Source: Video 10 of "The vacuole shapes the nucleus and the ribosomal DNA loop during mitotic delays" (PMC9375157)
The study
The authors use fluorescence microscopy of Saccharomyces cerevisiae to examine the shape of the nucleus and of the ribosomal DNA (rDNA) array on chromosome XII when cells are held in mitosis before anaphase, and which cell components affect these shapes.

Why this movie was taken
It follows live cells during treatment with nocodazole, a drug that depolymerises microtubules and arrests cells before anaphase. An asynchronous culture was immobilised on coverglass and filmed right after the drug was added. Panels, left to right: bright field; Hta2-mCherry (red, histone, chromatin); Vph1-GFP (green, vacuolar membrane); Net1-CFP (cyan, rDNA); merge of the fluorescent channels. Each time point is a single confocal superresolution (Airyscan) plane, so structures may lie outside the plane. One frame every 5 min for 3 h; the printed clock runs from 0 to 180 min. Scale bar 3 µm.

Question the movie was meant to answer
How are chromatin, rDNA and vacuoles positioned and shaped relative to each other over time in nocodazole, and does this change?

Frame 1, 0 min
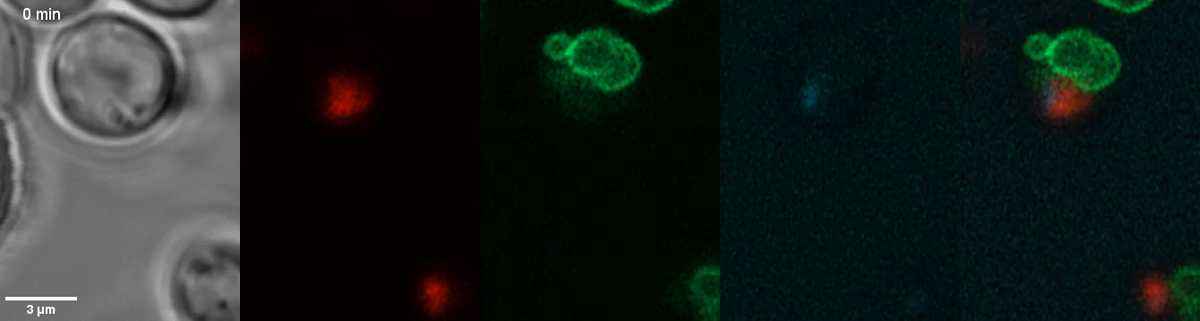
The fully visible yeast cell is about 5 µm across, and a blurred dark shadow outside its rim may be a small bud below or above the focal plane, so G1 and S phase are both possible; nocodazole cannot have arrested it yet. Yeast keeps its nuclear envelope intact through mitosis, so chromosomes, nucleolus and spindle share one compartment that must fit beside the vacuole. Hta2 marks the bulk chromatin, here a compact mass about 2 µm wide pressed against the vacuole. Net1 binds the rDNA repeats of chromosome XII, and its faint signal forms a cap about 1.3 µm long on one flank of that mass, to the side of the vacuole contact and away from the shadow, consistent with the usual interphase nucleolus against the envelope. Vph1, a subunit of the vacuolar proton pump, outlines a large vacuole of touching lobes with a small one attached. In the neighbouring cell, chromatin also lies beside the vacuole.

In a normal cycle, microtubules anchor centromeres at the spindle pole body, position the nucleus and build the spindle. Without them, unattached kinetochores should trigger the spindle checkpoint and hold cells before anaphase, while budding and membrane synthesis can continue. The movie asks whether the nucleus and rDNA then change shape, and whether the vacuole shapes them. One optical plane cannot yet show the whole rDNA array.

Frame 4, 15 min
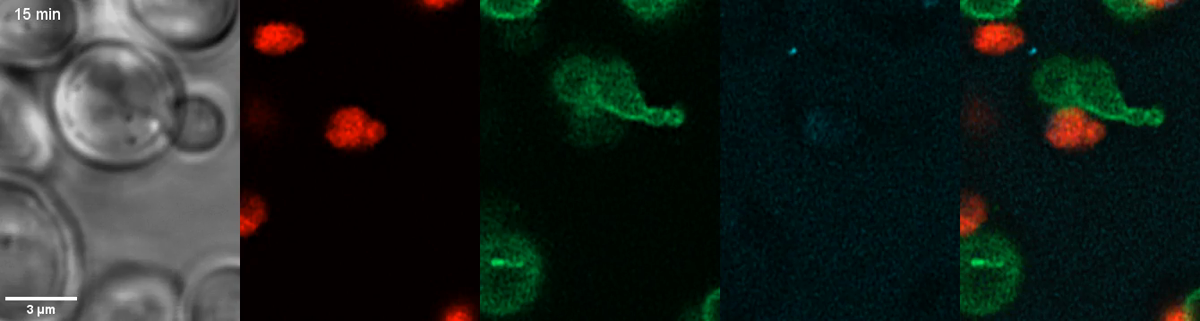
The cell is growing a bud and passing vacuole into it, so polarised growth continues early in nocodazole. The bud enlarges from roughly 1.5 µm at 5 min to about 2 µm now. That is large for 15 min of growth, so the shadow at 0 min was probably already a small bud and the cell was probably in S phase.

Between 10 and 15 min the mother's vacuole sends a thin Vph1-lined tubule, beaded at its tip, through the neck. This looks like the segregation structure of vacuole inheritance, which in other work the myosin Myo2 pulls along actin filaments (PMC10887072); that would explain why it can form without microtubules.

The Hta2 mass stays in the mother beneath the vacuole, but changes from rounded to tapered, then gains a small bud-facing lobe. Remaining microtubules or vacuole contact could cause this. Net1 caps the side away from the bud at 5–10 min, its centre 0.6–0.8 µm from that of the chromatin, and is dimmer but still on that side at 15 min. The rDNA therefore starts on the far side of the nucleus from the bud; the dimming may reflect the focal plane, and its shape remains unresolved.

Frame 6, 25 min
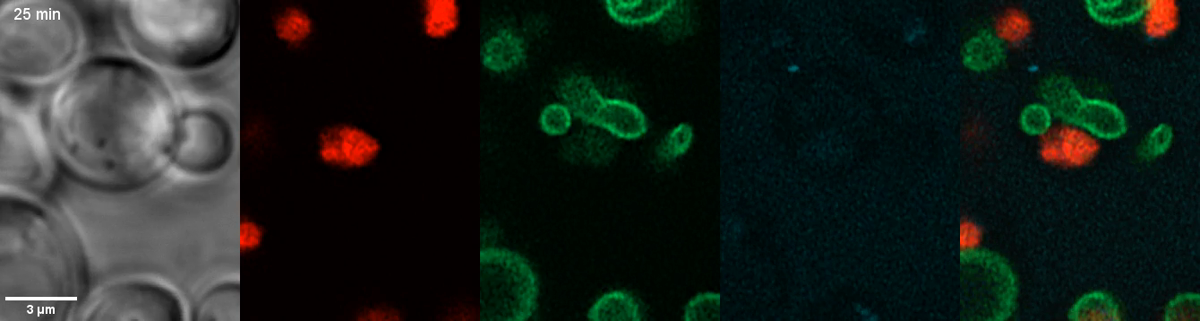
The mother has vacuole membrane in its bud. At 20 min a Vph1-lined tubule still runs unbroken through the neck. By 25 min the bud holds its own elongated compartment about 1 µm long, and the mother's part has rounded into a sausage-shaped lobe beside a separate-looking small vacuole. This could be fission of the segregation structure, but a thin link could equally lie outside this plane: in unperturbed cells the structure can last more than an hour (PMC11586526).

The nucleus has not followed the vacuole. Hta2 chromatin stays in the mother, about 2.5 µm long and nested against the vacuole's underside, which fits actin-driven vacuole inheritance not needing the nucleus to move. The bud-facing lobe is still set off by a cleft at 20 min and merges into a tapered outline by 25 min, so it lasted only about 10 min. The bud grows only slightly, and a checkpoint arrest cannot yet be distinguished from normal S/G2. Net1 remains weakly on the side away from the bud at 20 min, then spreads into a haze without a patch at 25 min, so the rDNA has probably left this plane.

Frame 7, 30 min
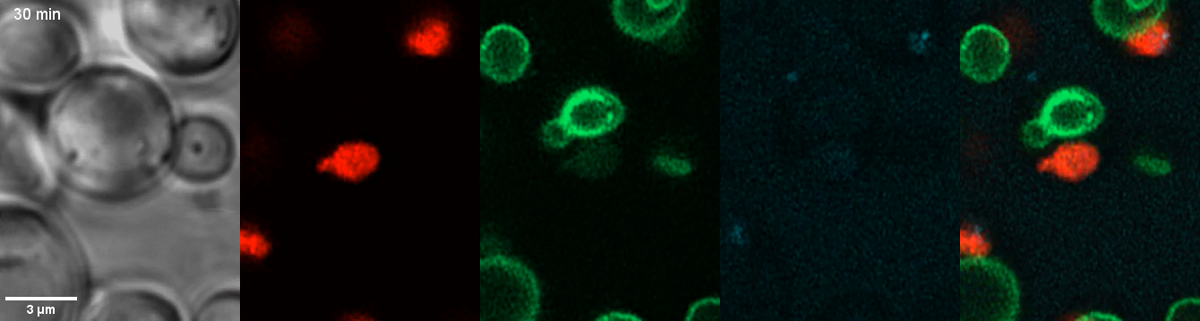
The bulk chromatin draws into a rounder body about 2 µm across, with a thin Hta2 tail roughly 0.6 µm long pointing away from the bud, the side where Net1 lay up to 20 min. The tail could be a chromosome segment next to the rDNA, perhaps the chromosome XII arm, or chromatin still tethered at the envelope. Net1 gives only a weak haze over the chromatin, no longer concentrated on that side, and does not mark the tail, so its identity is a guess, and a single frame cannot show that it lasts.

The mother's vacuole remodels alongside. Its sausage-shaped lobe is now a broad oval touching a small lobe, probably through lobe rearrangement or fusion, although bright field suggests a focal shift that could exaggerate both changes. The chromatin still lies against its underside. The bud, barely larger, keeps its Vph1 compartment with no link to the mother in this plane, which cannot show whether inheritance is complete. The cell's chromatin remains in the mother, but arrest is not yet demonstrated.

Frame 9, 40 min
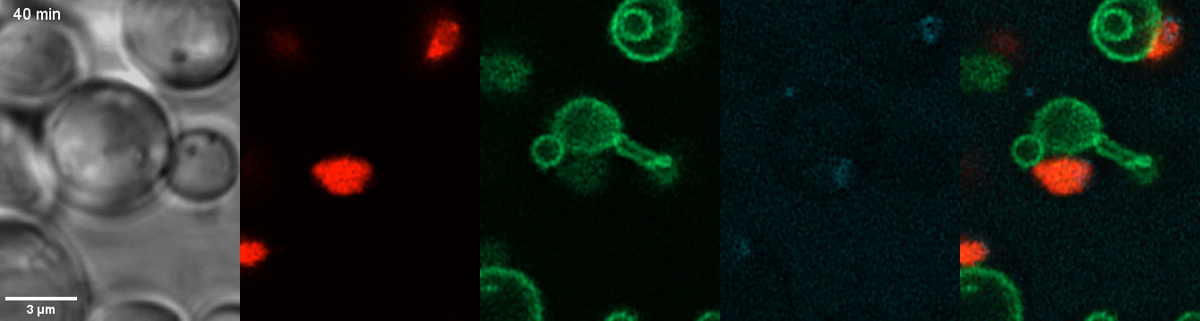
The rDNA comes into view on the opposite side of the nucleus from where it started. At 35 min a Net1 patch appears at the bud-facing edge of the chromatin, and by 40 min it is about 1.2 µm long and centred 0.8 µm toward the bud, whereas up to 20 min Net1 lay 0.6–0.8 µm away from the bud. The nucleus may have rotated after losing its microtubule anchors, or this plane may now cut another part of an extended array. The chromatin tail persists at 35 min on the side opposite this Net1 patch, which weakens my rDNA-linked explanation, and broadens into a wedge by 40 min. The wedge's flat side follows the vacuole, suggesting contact shapes the nucleus.

The mother and bud vacuoles are joined, or joined again: at 40 min a Vph1-lined tubule about 2 µm long runs from the mother's vacuole through the neck to the bud's compartment. The link was probably out of plane at 25–35 min, although a new segregation structure could also have formed. At 35 min the mother's vacuole holds a Vph1-lined ring inside its outer membrane, probably an invagination or internal vesicle, and the upper neighbour shows a similar one by 40 min. The chromatin remains undivided in the mother while the bud enlarges slightly; this still does not prove arrest.

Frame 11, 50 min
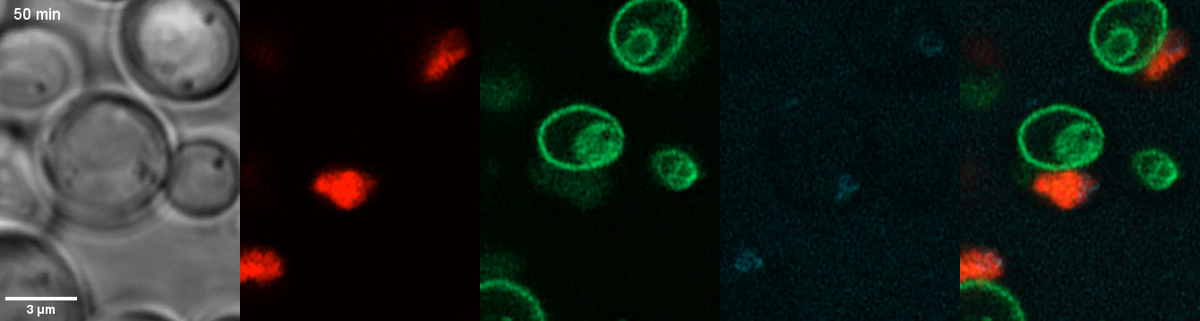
The rDNA now holds a consistent place at the bud-facing edge of the nucleus. Net1 stays there at 40, 45 and 50 min, in a short band that at 45 min sits where the Hta2 mass is notched between two prongs, then in a small branched patch beside a blunt chromatin point. The nucleolus largely excludes bulk chromatin, so the notch probably marks its border, with the prongs being chromatin flanking it. One plane cannot tell whether the rDNA is compact or a loop seen in cross-section.

The mother's vacuole is cut as a round and then a wide oval profile about 3.5 µm across, enclosing a Vph1-bearing body. This is probably an invaginated or internal vesicle, as in the upper neighbour. Chromatin stays pressed to its underside. The bud, about 3 µm across, holds a larger vacuole profile; no link is visible, but fission remains unproven.

Chromatin is still undivided and away from the neck, as expected without working microtubules, though a delay is not yet proof of arrest.

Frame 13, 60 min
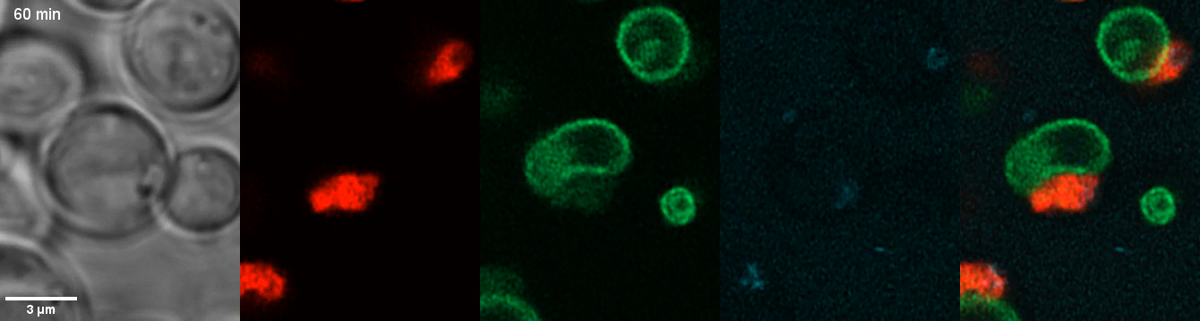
The nucleus and vacuole are fitting closely around each other. At 55 min the mother's vacuole is cut as a small round profile, with diffuse Vph1 signal beside it, and by 60 min it is a kidney-shaped profile over 4 µm long whose concave underside caps the Hta2 chromatin. Because that diffuse signal was already present, much of the apparent enlargement is probably a focal shift through one curved vacuole, although lobe fusion is possible. The filled Vph1 body inside the vacuole at 50 and 55 min could be an internal vesicle, or membrane of an overlapping lobe cut at a grazing angle.

The chromatin lengthens to about 3 µm, from roughly 2.3 µm at 50 min, its upper border now following the concavity and a small lobe pointing away from the bud. Net1 remains a patch about 1 µm long at the bud-facing edge, supporting a stable rDNA position. In the upper neighbour, Net1 at 60 min forms a ring with a dark centre that fills a chromatin-poor pocket at one end of the nucleus. This is probably rDNA arranged around a nucleolar centre, or a loop seen end-on; one plane cannot separate them.

The bud's vacuole stays separate in this plane, and the chromatin remains undivided.

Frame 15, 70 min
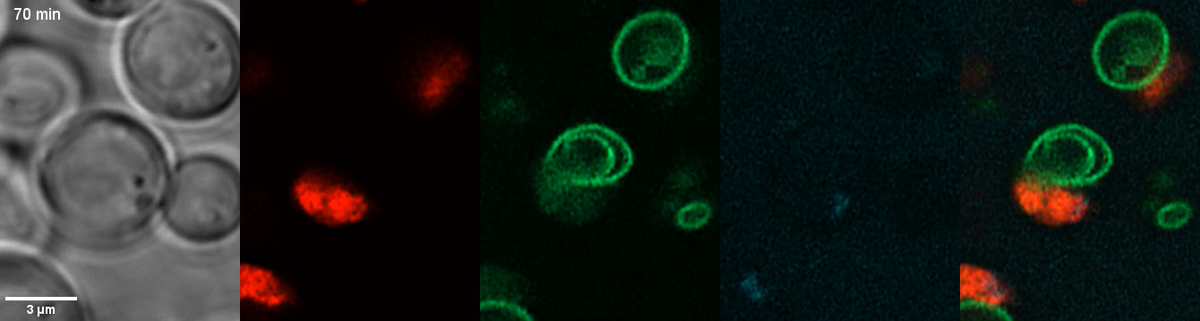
The nucleus turns and bends beneath the vacuole while the chromosomes stay together. The Hta2 mass remains about 3 µm long, but its bud-facing end, angled toward the vacuole at 60 min, angles away by 65 and 70 min. A cleft opens at 65 min on the side away from the vacuole and leaves a dimmer seam at 70 min. This is unlikely to be anaphase: the lobes stay joined in the mother and do not move apart. Net1 sits at the bud-facing end, not in the seam, so the rDNA probably does not cause it; a fold in the nucleus is possible.

The mother's vacuole shows two nested Vph1 outlines at 70 min, favouring an invagination or internal vesicle over my grazing-membrane suggestion, although overlapping lobes remain possible. The faint haze in the Vph1 channel over the chromatin does not show vacuole above or below the nucleus, because a similar haze lies over the nuclei of the neighbouring cells too; it is probably nuclear background. The bud's vacuole goes from round to two-lobed to oval, probably by remodelling or tilting.

Over 70 min budded without division increasingly suggests arrest.

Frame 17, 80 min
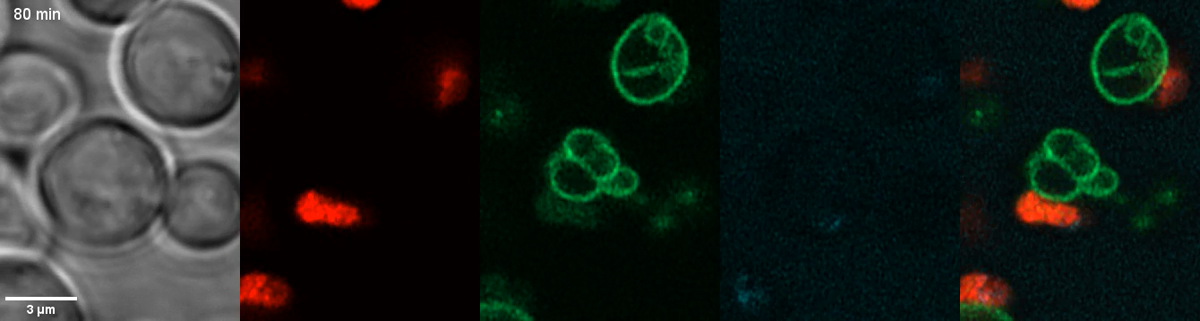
The mother's vacuole changes from nested membranes to a cluster of touching lobes. At 75 min a bent Vph1-lined sheet lies inside the outer profile; by 80 min there are two lobes about 2 µm across and a smaller one toward the bud. In other work, vacuoles invaginate before fission, so division of one compartment is possible. Lobes already overlapping in depth could give the same sequence, and this revives the explanation I ranked second at 70 min.

The nucleus stays fitted to this changing neighbour. Hta2 chromatin goes from a thick oval to a flatter bar about 2.7 µm long, its upper edge dipping under the nearest lobe, probably through reshaping or rotation of the nucleus. The 70 min seam is gone, so any fold was short-lived or left the plane. Net1 remains a faint patch at the bud-facing tip, giving rDNA position but not shape.

The bud's vacuole becomes irregular, then only blurred spots, probably by leaving the plane, though fragmentation is possible. The chromatin remains undivided.

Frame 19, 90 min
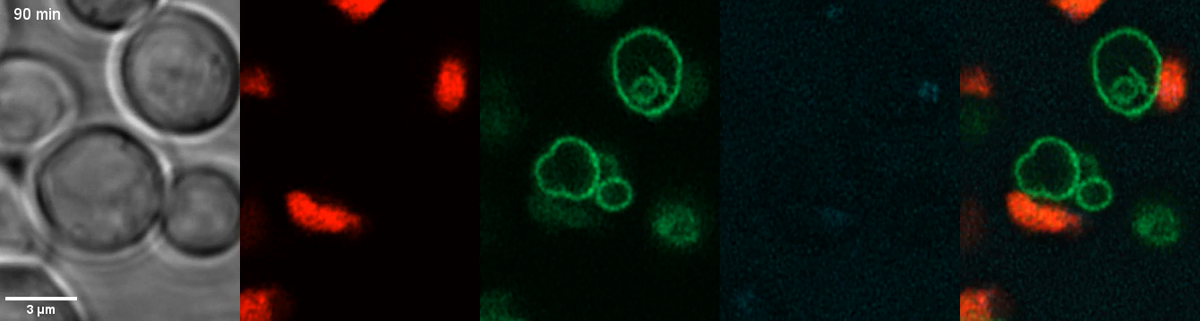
The nucleus bends around the vacuole. By 85 min the Hta2 chromatin has lengthened from about 2.7 to over 3 µm, with one arm rising beside the vacuolar lobe on the side away from the bud. At 90 min it remains a shallow crescent beneath the vacuole. Vacuole contact probably confines the nucleus, although rotation could contribute. Net1 stays at the bud-facing end as a patch about 1 µm across, rounded with a dimmer centre at 85 min and flatter and fainter at 90 min. The rDNA therefore keeps its side while the bulk chromatin bends; whether it is a loop or a compact array stays unresolved.

The mother's two larger vacuole lobes give way to one notched Vph1 outline without a partition. In other work, docked vacuoles concentrate the fusion machinery in a ring around their contact (PMC7349313), so fusion is plausible, but the blurred lobes at 85 min mean a focal shift could explain it. The smaller vacuole remains distinct.

The bud's intact round vacuole at 85 min makes the fragmentation I suggested at 80 min unlikely. At the same time a faint Vph1 strand near the neck suggests a lasting link to the mother. Undivided chromatin at 90 min further supports arrest.

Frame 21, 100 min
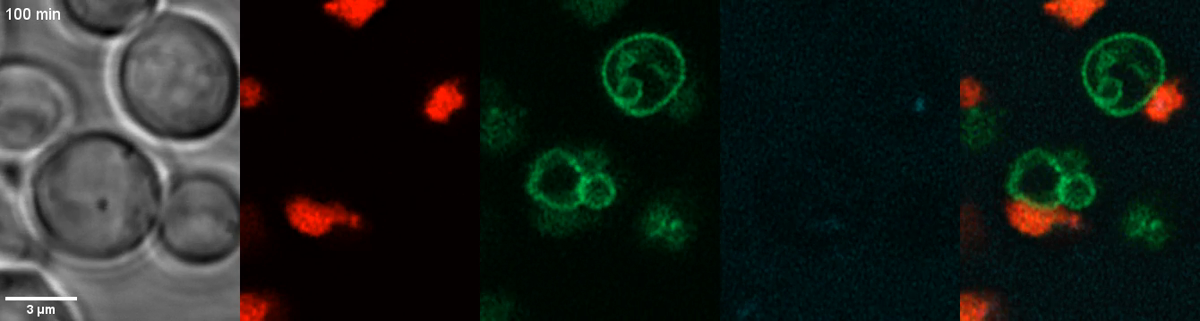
The bulk chromatin gathers into a body while a narrow arm extends toward the bud, where the rDNA has been lying. The shallow crescent of 90 min tapers at 95 min, and by 100 min a rounded Hta2 mass under the vacuole leads through a dimmer bridge to a small tip. Very faint Net1 signal overlaps this arm at both times, so it may be chromatin running beside the rDNA in the nucleolar part of the nucleus. That would fit a stretched or looped array, but Net1 is too weak to trace one. The arm stays in the mother, arguing against anaphase.

The mother's vacuole loses its notch by 95 min, which is compatible with finished lobe fusion. Its smaller, blurred outline at 100 min is probably an off-centre cut, not shrinkage. The bud's vacuole again looks round, then patchy, further weakening fragmentation. In the upper neighbour, a curved internal membrane near the vacuole's rim supports invagination, and the chromatin still lies against that vacuole.

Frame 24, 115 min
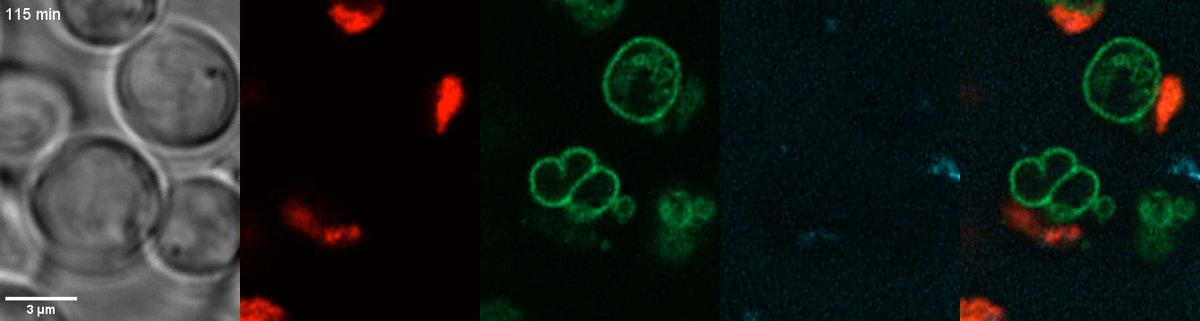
The rDNA draws out into a line along the bud-facing arm of the nucleus. The chromatin reaches about 3.9 µm at 105 min and remains about 3.5 µm long beneath the vacuole lobes, with its narrow arm persisting. Net1 overlies or flanks that arm as a patch of about 0.7 µm at 105 min, then a thin band of about 1.2 µm at 110 min and 1.6 µm at 115 min, while the bulk chromatin dims as the plane passes nearer the arm. In other work on nocodazole arrest, the nucleolar part of the nucleus extends as a finger that can bend into a loop (PMC10298490), which this resembles; part of the lengthening may come from the changing plane.

The mother and bud still appear to share a vacuolar chain after nearly two hours. At 105 min the mother's Vph1-lined lobes taper through the neck into several bud vacuoles, and a faint strand follows at 110 min, though touching membranes need not share a lumen. The mother's large lobe is smooth at 110 min and a cluster of lobes with partitions at 115 min, so the fusion I called compatible with finished at 95 min was probably a different cut or reversible lobing.

The brighter Net1-channel patch outside the bud is probably debris. In the upper neighbour, Hta2 chromatin changes from rounded to a plate along the vacuole, suggesting similar confinement, although rotation could contribute. The undivided chromatin remains consistent with arrest.

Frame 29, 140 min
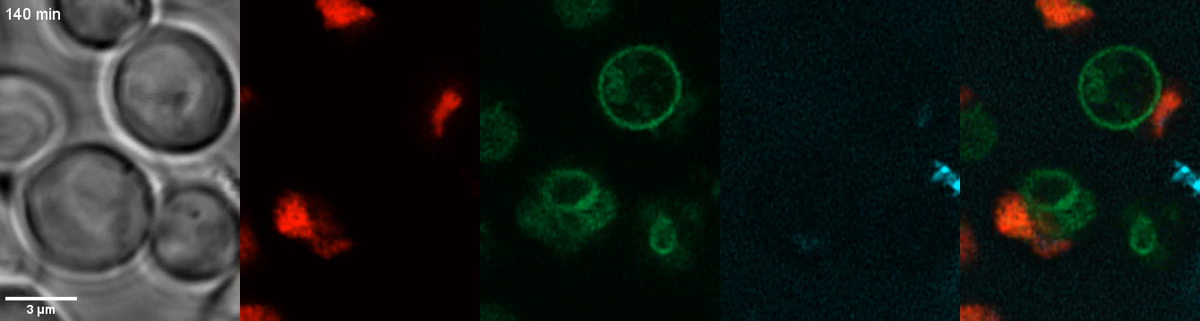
The rDNA goes from a line to a ring. Net1 forms a band beneath the vacuole, reaching about 1.8 µm at 125–130 min, along the bud-facing arm of the chromatin. At 135 min Hta2 outlines a hollow loop about 1 µm across at that end, and patchy Net1 follows it around a dark opening. This is the clearest view so far of an rDNA loop, either formed by bending of the band or the same loop turned face-on. No Vph1 outline fills the opening, whereas in other work the space under such loops is occupied by vacuole (PMC10298490). By 140 min the bulk chromatin is a bright body on the side away from the bud, with a dim arm toward the bud that carries a compact Net1 patch, so the ring was seen in one frame only.

The nucleus also appears to wrap around the vacuole. Hta2 chromatin lies as a bar along the vacuole's underside at 120 min, broadens under it by 130 min, and at 135 min surrounds much of a blurred Vph1 lobe. A cup of chromatin cut at a new level would give this sequence, so focal shift or rotation probably exaggerates the change.

The mother's vacuole loses its partition by 125 min but shows lobes again at 130 min, favouring reversible lobing or changing cuts over stable fusion. The chromatin parts remain joined in the mother, consistent with continued arrest.

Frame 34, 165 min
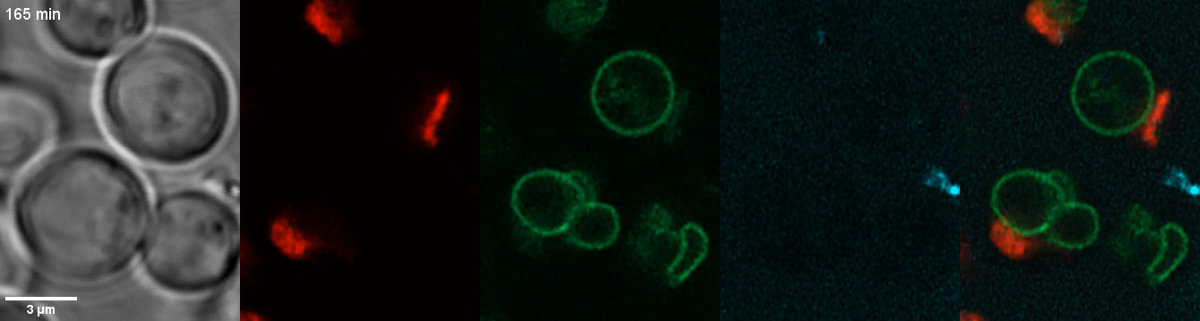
The bulk chromatin gathers at the side of the mother away from the bud, while a thin arm still runs toward the bud beneath the vacuole. Hta2 is a crescent about 3 µm long at 145 min and two joined bodies with a dim tail at 150 min. From 155 min the in-focus body is only about 2 µm long, but a very thin strand and, from 160 min, a dim haze of Hta2 extend from it toward the bud, so the chromatin still spans about 3.5 µm at 160–165 min. The arm has therefore mostly left the plane, not retracted. Net1 faintly overlaps the tail at 150 min and then disappears, while a neighbouring nucleus still shows it at 155–160 min, so the rDNA has probably left the plane too and its place in the strand is a guess.

Vph1-lined lobes now occupy the space where the arm lay: two at 150 min, three at 155–160 min. Since the chromatin still reaches past them, they are more likely to be lobes revealed by a focal shift than lobes that displaced the nucleus. In the upper neighbour, Hta2 forms a plate about 2.4 µm long and 0.7 µm wide along the vacuole, again suggesting confinement.

The bud's vacuoles vary between cuts, and no chromatin appears in the bud, consistent with continued arrest.

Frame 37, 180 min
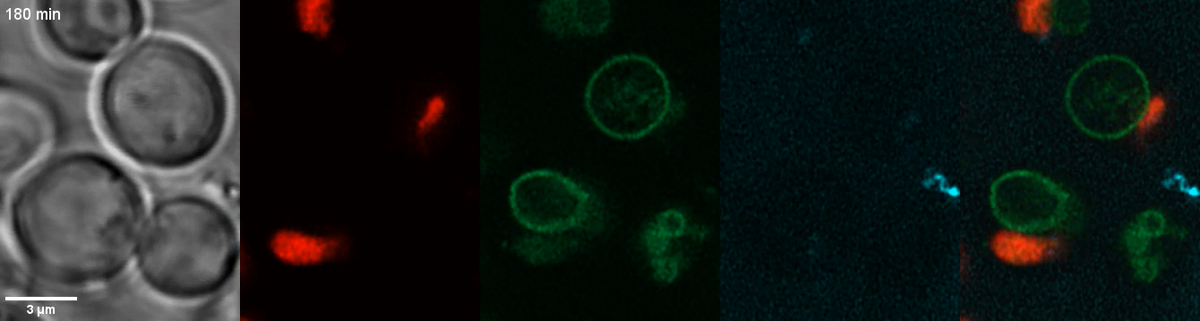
The nucleus is again in plane along its length beneath the vacuole, with its nucleolar side still facing the bud. At 170 min the Hta2 chromatin spans more than 3.5 µm, including a dim arm, while all three vacuole lobes remain, so lobes and arm coexist. At 175–180 min the chromatin is a thick bar with a dimmer bud-facing end, where very faint Net1 returns about 1.2 µm from the chromatin's centre. This supports a persistent rDNA position, but cannot distinguish a loop from a compact array.

The mother's vacuole shows one oval profile at 175 min and a lemon-shaped one at 180 min, so fusion is possible, but earlier reversals favour changing cuts. The upper neighbour's chromatin plate looks shorter beside an almost unchanged round vacuole, so its outline can vary without obvious vacuole remodelling; it also dims, so part of it may have left the plane.

After three hours, the chromatin remains undivided in the mother, consistent with preanaphase arrest.

